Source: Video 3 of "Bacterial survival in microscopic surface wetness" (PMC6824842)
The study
The authors let bacteria grow in a shallow layer of liquid medium on the glass bottom of a well while the water slowly evaporates at constant temperature and moderate humidity, as a simple model of a drying leaf surface. They examine the surface by microscopy and study the liquid, the arrangement of the cells and cell survival.

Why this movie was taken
To watch directly the final drying phase, when only a thin liquid layer (a few µm) is left on the colonized glass. The bacteria are Pseudomonas fluorescens (strain A506 in the main experiments), which may be solitary, in surface-attached aggregates or in floating clusters (pellicles). The standard medium is half-strength M9 with 2 mM glucose, dried at 28°C and 70% or 85% humidity; the exact humidity for this movie is not stated. Single greyscale view, apparently transmitted light, 10x objective; no fluorescent marker is described for it. Red arrows and a label on the frames mark "aggregates". Scale bar 100 µm. It is said to play at real-time speed; no clock is printed.

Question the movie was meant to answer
How does the last thin layer of liquid behave as the surface dries, and does its behaviour differ between places with and without bacterial cells or aggregates?

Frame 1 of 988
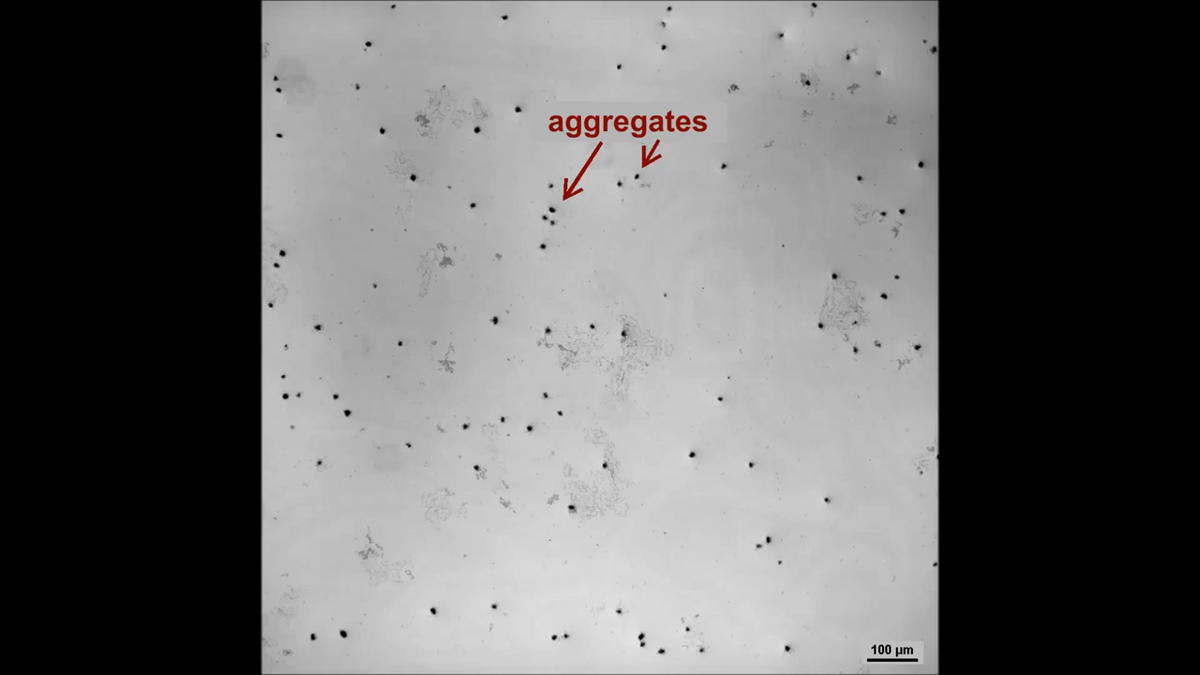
Pseudomonas fluorescens has colonized this glass, and its cells now sit under the last few micrometres of evaporating medium, a stand-in for a drying leaf surface. Some cells have built compact, dense aggregates, seen as dark bodies about 10 µm across, including those arrowed. Others probably form the flat, lacy patches, from about 30 to more than 200 µm wide. These are probably pellicle fragments, because the authors label similar faint patches as floating pellicles in companion movies; one frame cannot show whether they float here. The faintest specks may be solitary cells or very small groups, which a 10x objective barely resolves.

As water leaves, the M9 salts should concentrate, so the bacteria face rising osmotic stress as well as loss of liquid. Wettable cells and their extracellular matrix can pin a liquid edge, and a body taller than the film should hold a meniscus by capillarity. The movie therefore tests whether colonized spots keep water when bare glass loses it.

For now the film appears continuous: no receding front or isolated droplet is visible, and bare and colonized areas share a similar smooth background. Small bright flares beside some aggregates, especially near the upper edge, may mean that the liquid surface already curves around them, though one frame cannot establish this. Contrast comes from transmitted light, so it does not report whether cells are alive.

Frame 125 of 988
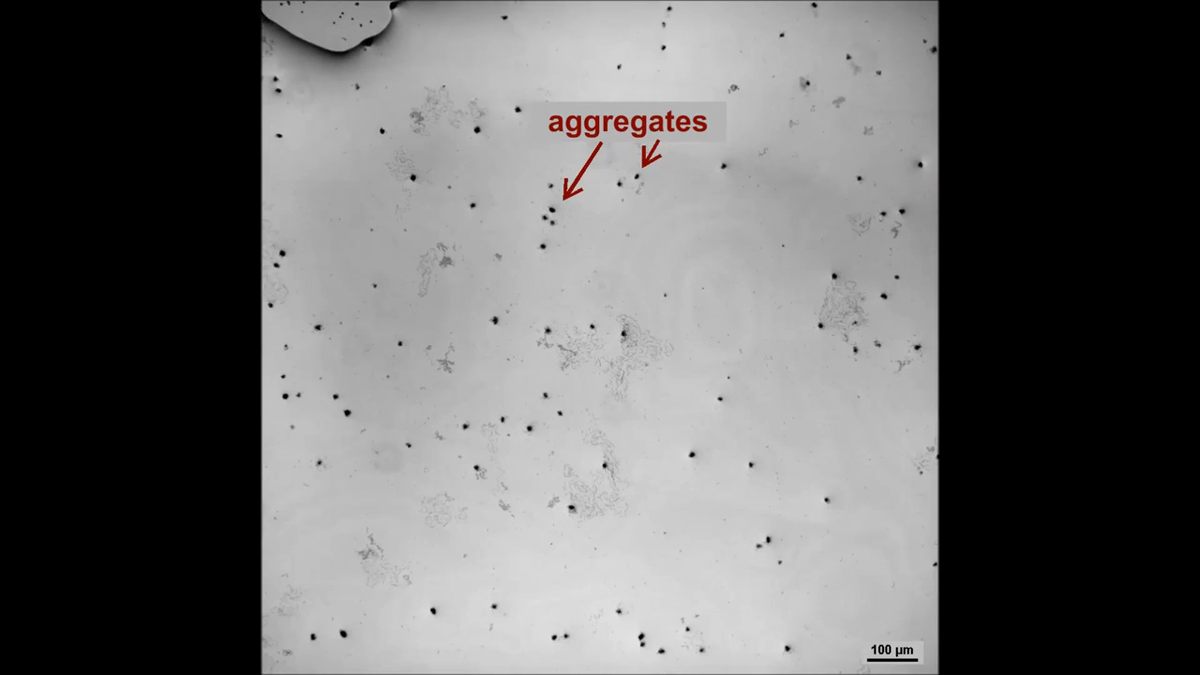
The film has ruptured or receded beyond the field's upper-left edge, and a dry area about 250 µm wide has advanced roughly 100 µm inward within about 45 frames. Its speed suggests capillary retraction of a thinned film rather than evaporation alone. The thick dark rim is probably a steep meniscus of collected liquid.

Aggregates already shape this front: its edge is notched at two dense bodies that were there beforehand, consistent with their wettable cells and matrix pinning it while bare glass between them clears. Behind it lie about a dozen new dark specks, probably microdroplets; whether each surrounds cells is unresolved.

In the still-wet upper right, several flat patches drift tens of micrometres together while dense aggregates stay put, so those patches are loose or floating clusters carried by flow. The flares there fade, and one aggregate darkens before lightening again. Perhaps displaced liquid briefly thickened the film and flattened its menisci.

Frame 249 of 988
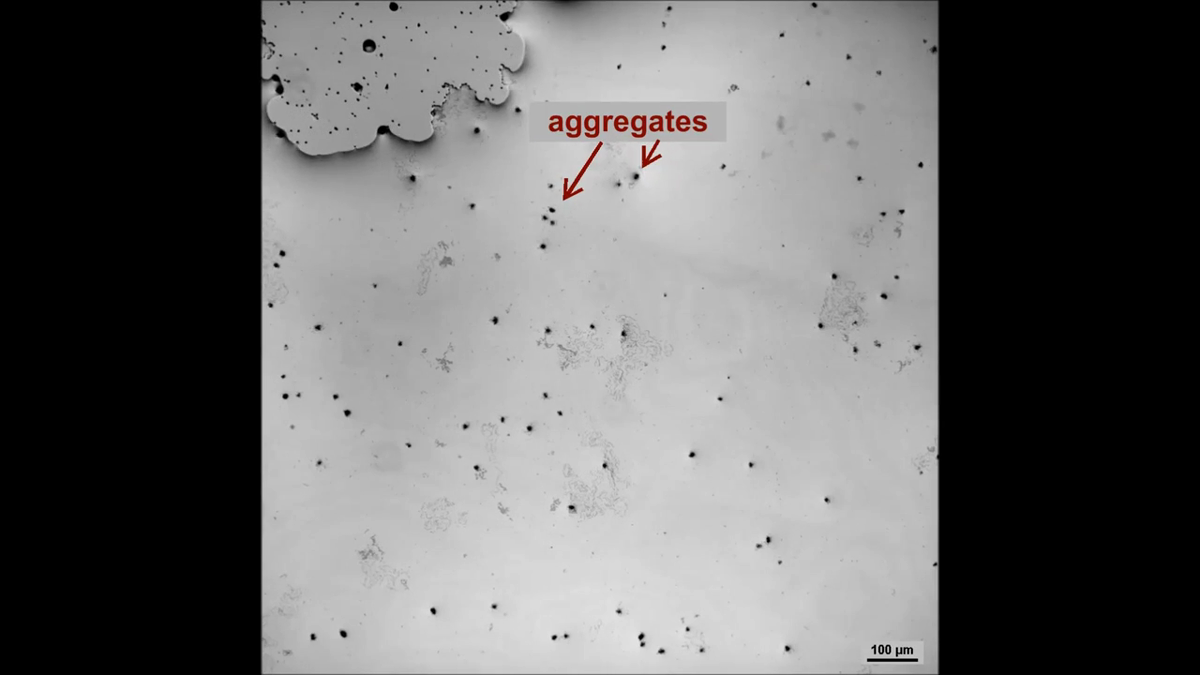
Dewetting continues, and the bacteria now decide where water stays: the front moves about 200 µm deeper, and the bare glass behind it clears while colonized spots hold back liquid. The two dense aggregates that notched the edge earlier are now stranded inside larger dark droplets, the biggest roughly 25 µm across, so pinning ended with each keeping its own water. Other aggregates now hold the front back, leaving rounded lobes that bulge across bare glass between them.

A flat, lacy patch pins it too, although it is not fixed in place. It lies almost still for about 170 frames, then slides roughly 45 µm and blurs as the front nears, and only then does the edge catch on it and turn ragged. It is therefore probably a floating pellicle fragment, lifted by displaced liquid and caught as the film thins beneath it, with many small wettable cells gripping the edge. The patches at upper right still drift and blur in the same way, while dense aggregates do not move.

Dozens of microdroplets remain where no aggregate was visible. Solitary cells below 10x resolution may have seeded some, as the authors mark in a 20x companion movie; salt residue or film instability could explain others.

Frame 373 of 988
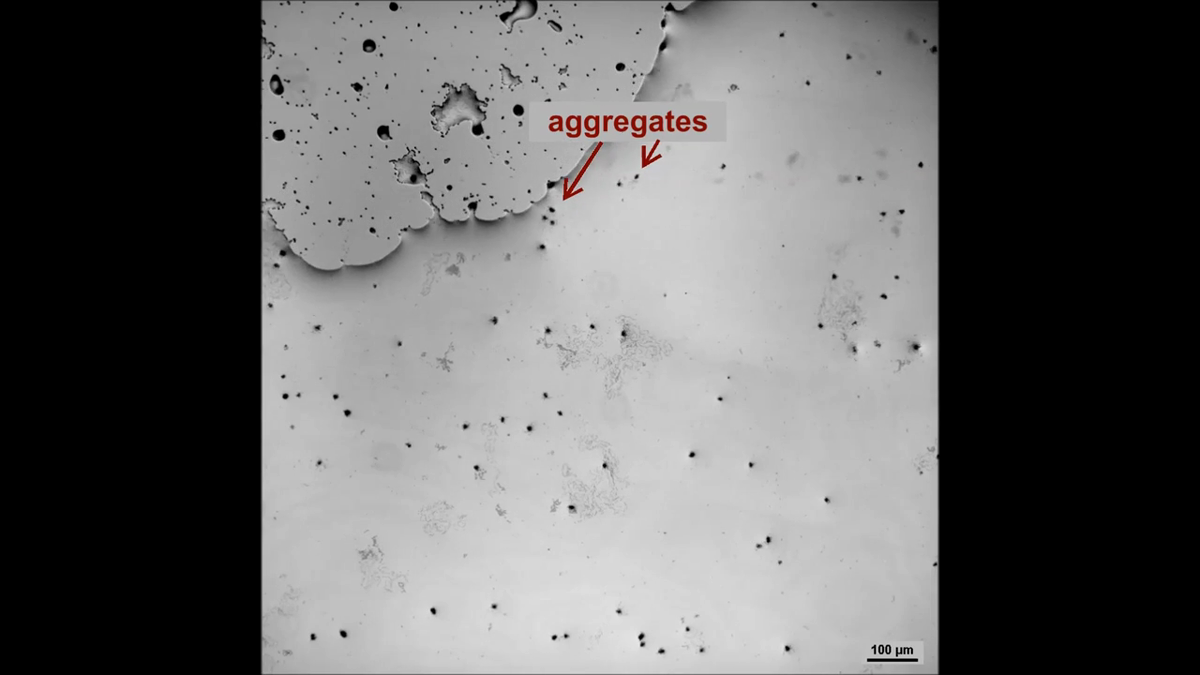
The bacteria are now dividing the retreating film into separate water refuges, and colony architecture sets the size of each. The lacy patch that stalled the front has been bypassed on both sides and cut off as a ragged puddle about 100 µm wide. Many small wettable points, rather than firm attachment, probably let it grip the edge. A smaller patch with a dense aggregate beside it, which shifted only about 10 µm, then holds the front and is cut off too, leaving a liquid tail that still touches the film. Single dense aggregates keep only compact, rounded droplets.

The front advances another 200 µm or more across bare glass. A second dry area enters from beyond the upper edge and merges with the first, trapping further droplets between them. Stranded droplets keep the same footprint. Concentrated salts probably slow their evaporation, since in this experimental system microscopic wetness does not persist with pure water (PMC6824863).

In the wet film to the right, flares appear at two aggregates, vanish, then appear at others. This suggests passing changes in film thickness that briefly reshape their menisci. Ahead of the front, another lacy patch begins to slide by about 20 µm.

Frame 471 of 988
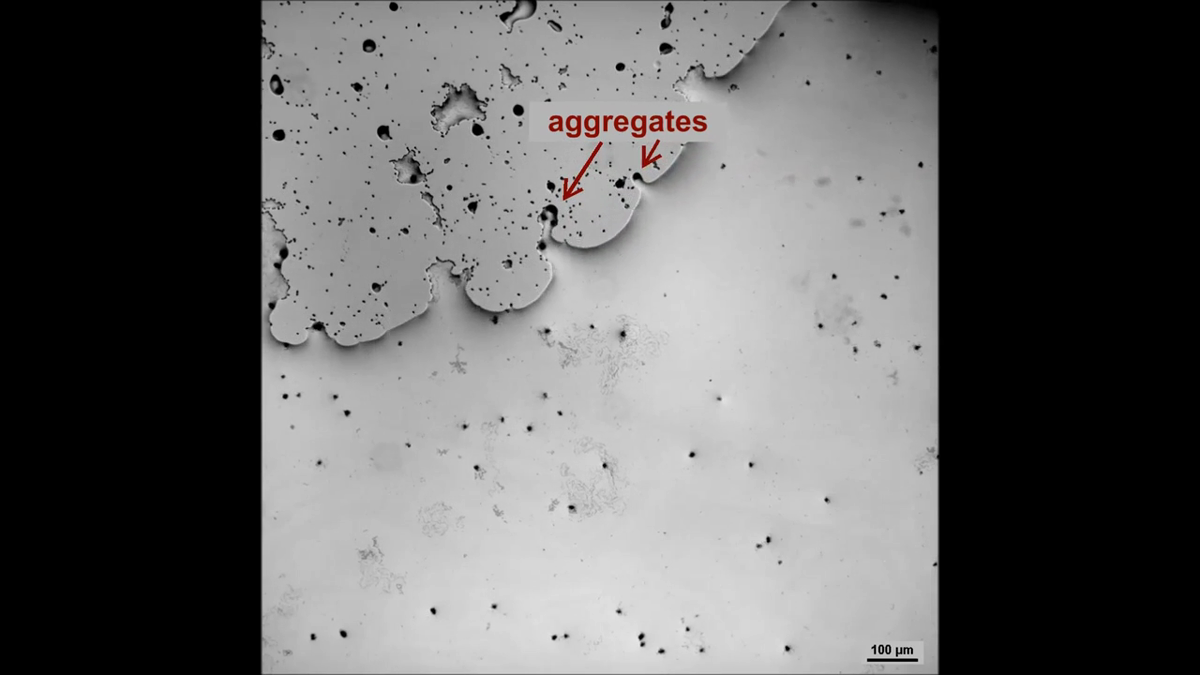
The arrowed aggregates now show how neighbours act as a group. The front reaches the left cluster, catches on its closely spaced bodies, and breaks into two rounded lobes that pass on either side across bare glass. The cluster is left at the tip of a narrow liquid neck, so for now three bodies within about 25 µm of each other share one irregular pocket, still joined through the neck to a fourth body roughly 50 µm away and to the film. By the right arrow, one of two aggregates about 40 µm apart is already stranded in its own droplet while the other still holds the edge. Spacing, as well as size, probably sets how much water each refuge keeps.

A lacy patch near the front behaves like the earlier ones, holding a broad, ragged peninsula while lobes run past it. Before it was caught, it slid more than 40 µm in the liquid, so a patch need not be fixed to the glass to hold water. A small branched patch ahead of the front is now sliding about 30 µm too, although it lay still for several hundred frames, and it holds nothing yet. The front elsewhere gains roughly 150–250 µm, leaving fresh microdroplets behind.

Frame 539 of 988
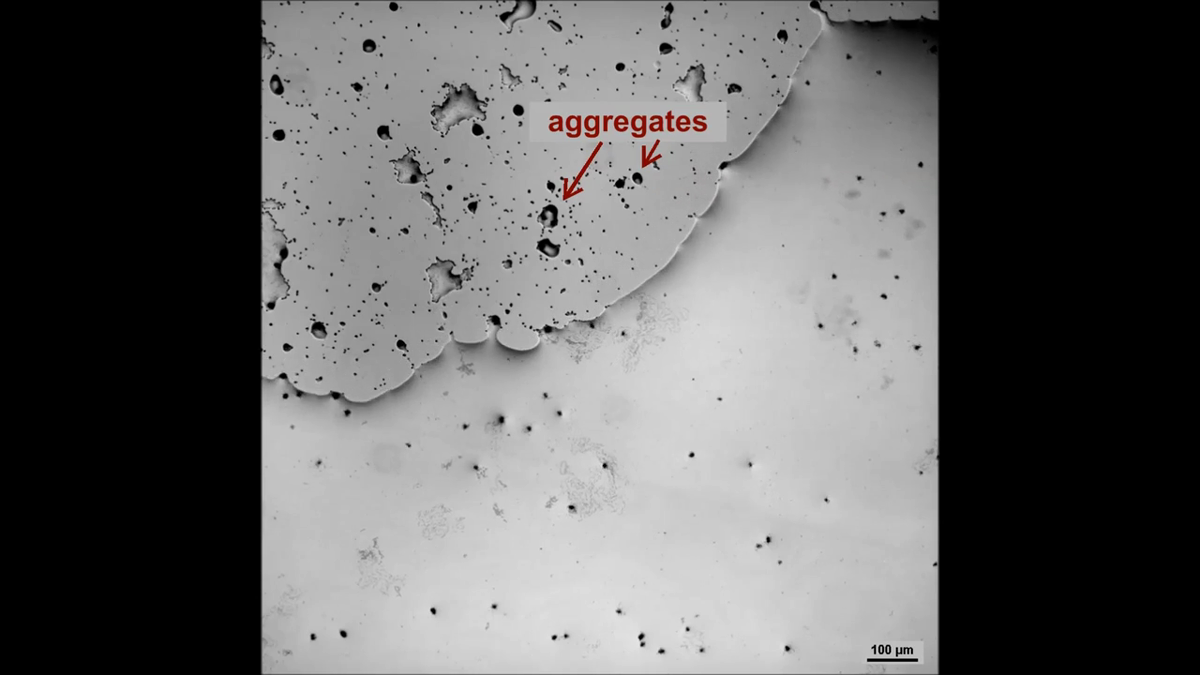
The aggregates give up the film one by one, and their spacing shows in how the water is shared. At the left arrowed cluster the neck pinches between the upper three bodies and the fourth, then breaks from the film by about frame 503. The three close neighbours keep one common droplet and the more distant fourth keeps its own, each about 45 µm across. The right arrowed aggregate detaches earlier, in its own small droplet, while the lacy patch's peninsula is cut off as a ragged puddle about 70 µm wide.

The front sweeps roughly 100–150 µm across open glass but slows at the next large lacy patch, where its edge becomes finely scalloped. Part of that patch, motionless until now, separates and shifts by tens of micrometres along and toward the front, while nearby dense aggregates stay put. It is probably a floating pellicle fragment that displaced liquid has set loose. Small notches elsewhere on the front leave microdroplets, favouring tiny pinning sites, perhaps solitary cells, over random film breakup.

A third dry area enters at the upper right; an aggregate holds the narrow liquid bridge separating it from the main one.

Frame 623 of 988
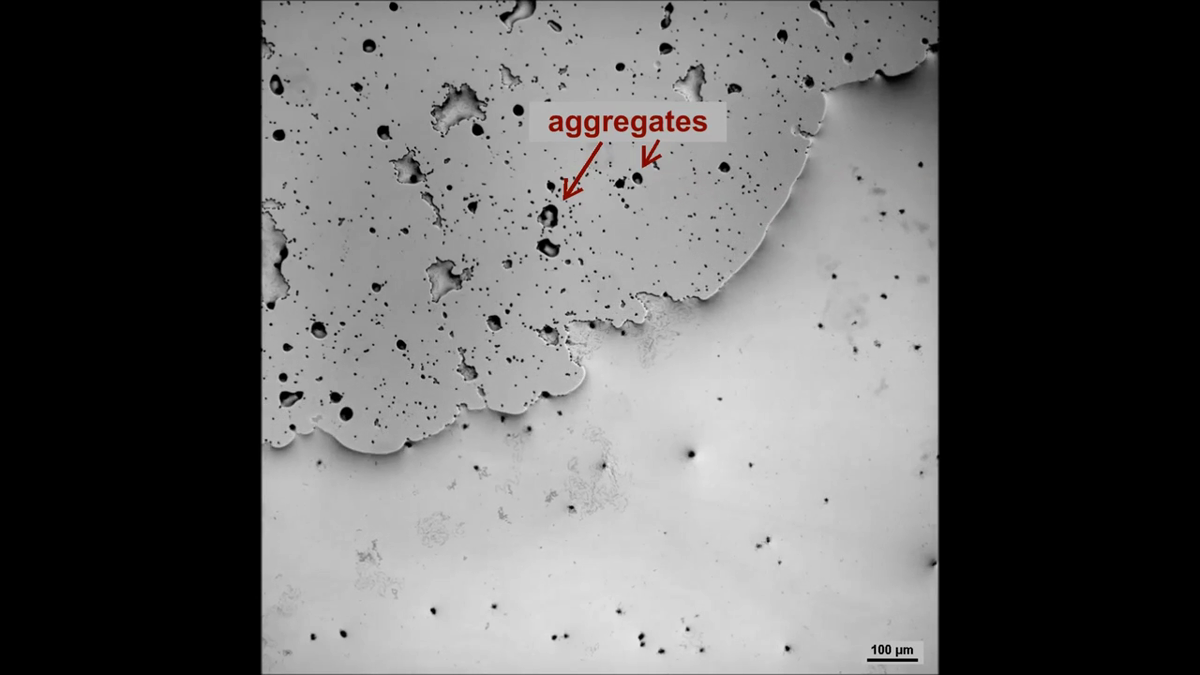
The large lacy patch is now the strongest anchor on this surface. The front barely moves where it meets the left half and only creeps into the right, yet gains about 100 µm across open glass on either side, leaving the patch at a step in the edge. The half that slid earlier now holds water too, and the small sliding branched patch keeps a ragged puddle. Movement in a deeper film therefore does not stop a patch from pinning the edge later, probably because the thinning liquid sets it down on the glass or because its many wettable cells hold liquid by themselves.

At lower left, two aggregates about 25 µm apart end up in one shared droplet, like the three close bodies of the arrowed cluster. Bodies about 40–50 µm apart have so far ended up separate, so spacing probably decides which neighbours stay connected.

The upper-right liquid bridge breaks, the dry areas merge, and its aggregate keeps an elongated droplet. Ahead of the front, one aggregate develops a flare that lasts through much of this interval while another loses its flare as the edge nears, consistent with displaced liquid changing film thickness.

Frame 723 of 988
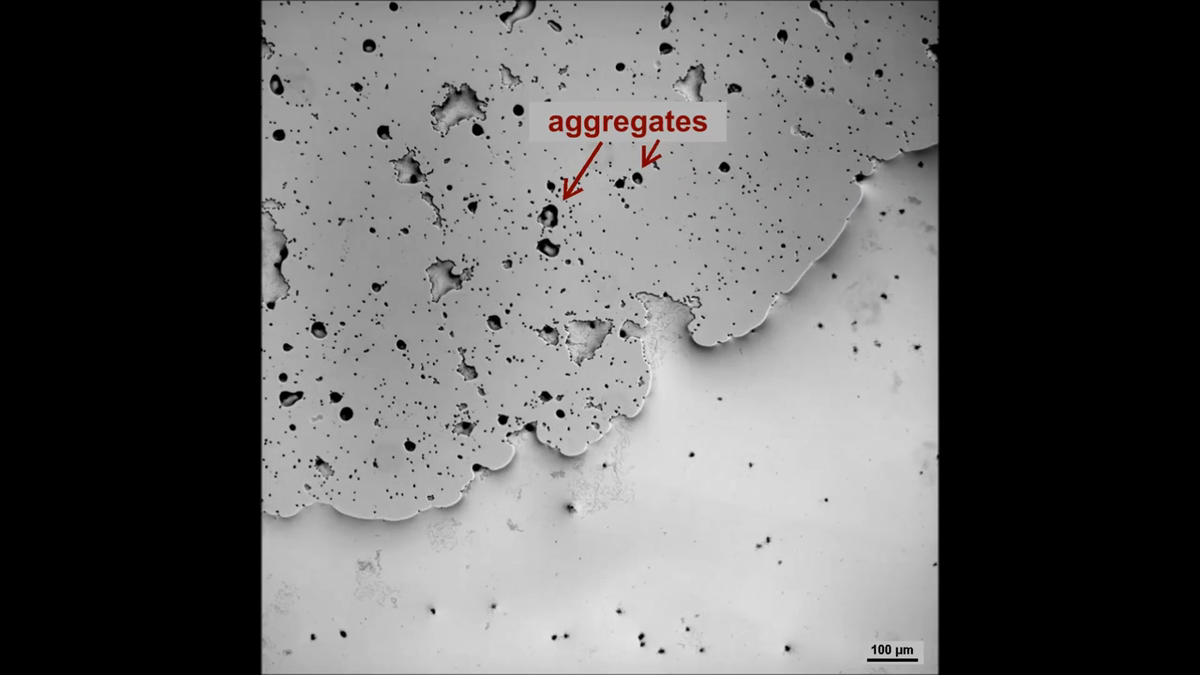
The large lacy patch now splits its water, with each half acting as a separate anchor. A lobe about 130 µm long sweeps across bare glass beneath the left half, cutting it off as a ragged puddle roughly 90 µm wide. The right half still holds a broad neck of film, while another lobe bulges past its far side. The split follows the gap opened when the right half slid away, where few cells or little matrix remain to grip the liquid.

At lower left, a row of aggregates briefly holds the front in scallops. Several are then left in separate droplets, while others still pin the new edge; near the right margin, a small aggregate becomes a fresh pinning corner.

Ahead of the front, several lacy patches start to shift by roughly 15–50 µm while dense aggregates stay put, although these patches had barely moved before. The passing thicker film of displaced liquid probably frees them. The earlier flare ahead of the front has vanished, and another aggregate now flares, so the film there is still changing. Earlier refuges keep the same footprint.

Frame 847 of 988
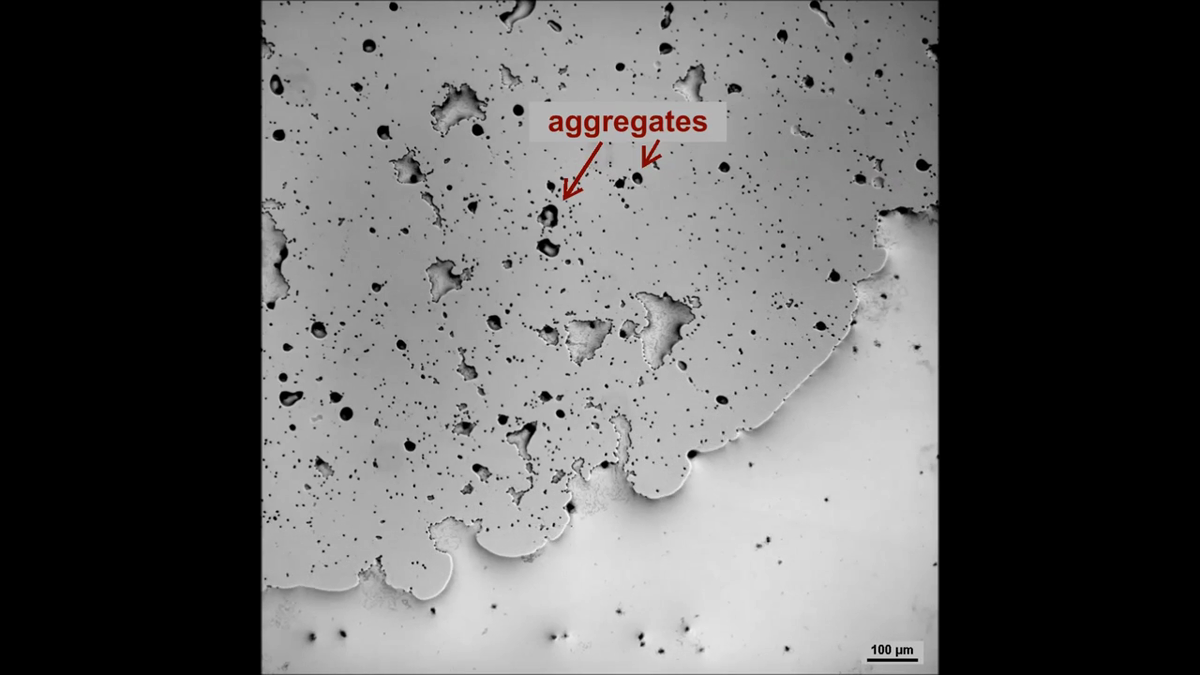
The right half of the large lacy patch finally gives up the film but keeps a ragged puddle about 100 µm wide and 140 µm long. Two lobes over bare glass meet behind it and pinch off its neck between about frames 769 and 777. The tail breaks into an oval droplet and a string of tiny ones, so some microdroplets come from breakup of liquid bridges and need not contain cells.

Dense aggregates then act in relay. Along the right side, two pin the edge in turn and detach in droplets about 20–25 µm across, wider than the bodies looked under film. Another is passed farther down, and the next now holds a corner. At lower left, lacy patches hold ragged necks while lobes run past. Just before capture, one slides about 60 µm ahead of the front, and the upper part of the lower central patch slides about 80 µm while its edge beside a dense aggregate stays still, so some patches may be tethered in places.

The open front gains roughly 130–200 µm but almost stalls near the right margin, at two dense aggregates and loose patches that drifted there. Earlier refuges keep their footprint, so stranded cells still have liquid, though their survival cannot be read here.

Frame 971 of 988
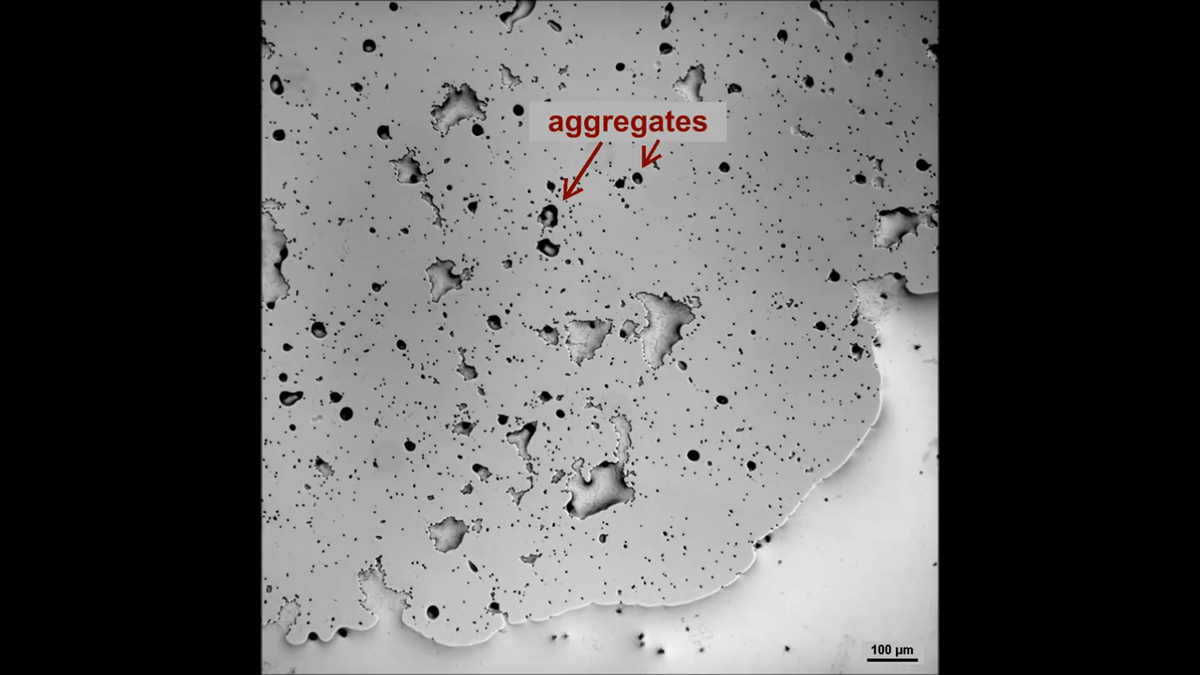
The front is now leaving water on the last patches in its path, and their architecture still sets each share. The central lacy patch is undercut as lobes from both sides close over bare glass. Its neck narrows to a thread, then breaks between about frames 909 and 915, leaving a ragged puddle roughly 130 µm wide. A droplet stays where the neck was, with no body visible there beforehand, again pointing to bridge breakup. A smaller patch to its left was cut off earlier. At the right margin, the drifted patches and the aggregates beside them keep a puddle about 80 µm wide, while a patch below it now pins the edge.

Dense aggregates continue the relay: on the right two are passed in turn, each keeping a droplet of about 20 µm, and a third now catches the front. At lower left, a pair holds scallops for over 60 frames. Open front gains about 100–200 µm.

Earlier refuges look unchanged, so bacteria in the largest puddles probably stay wet longest.

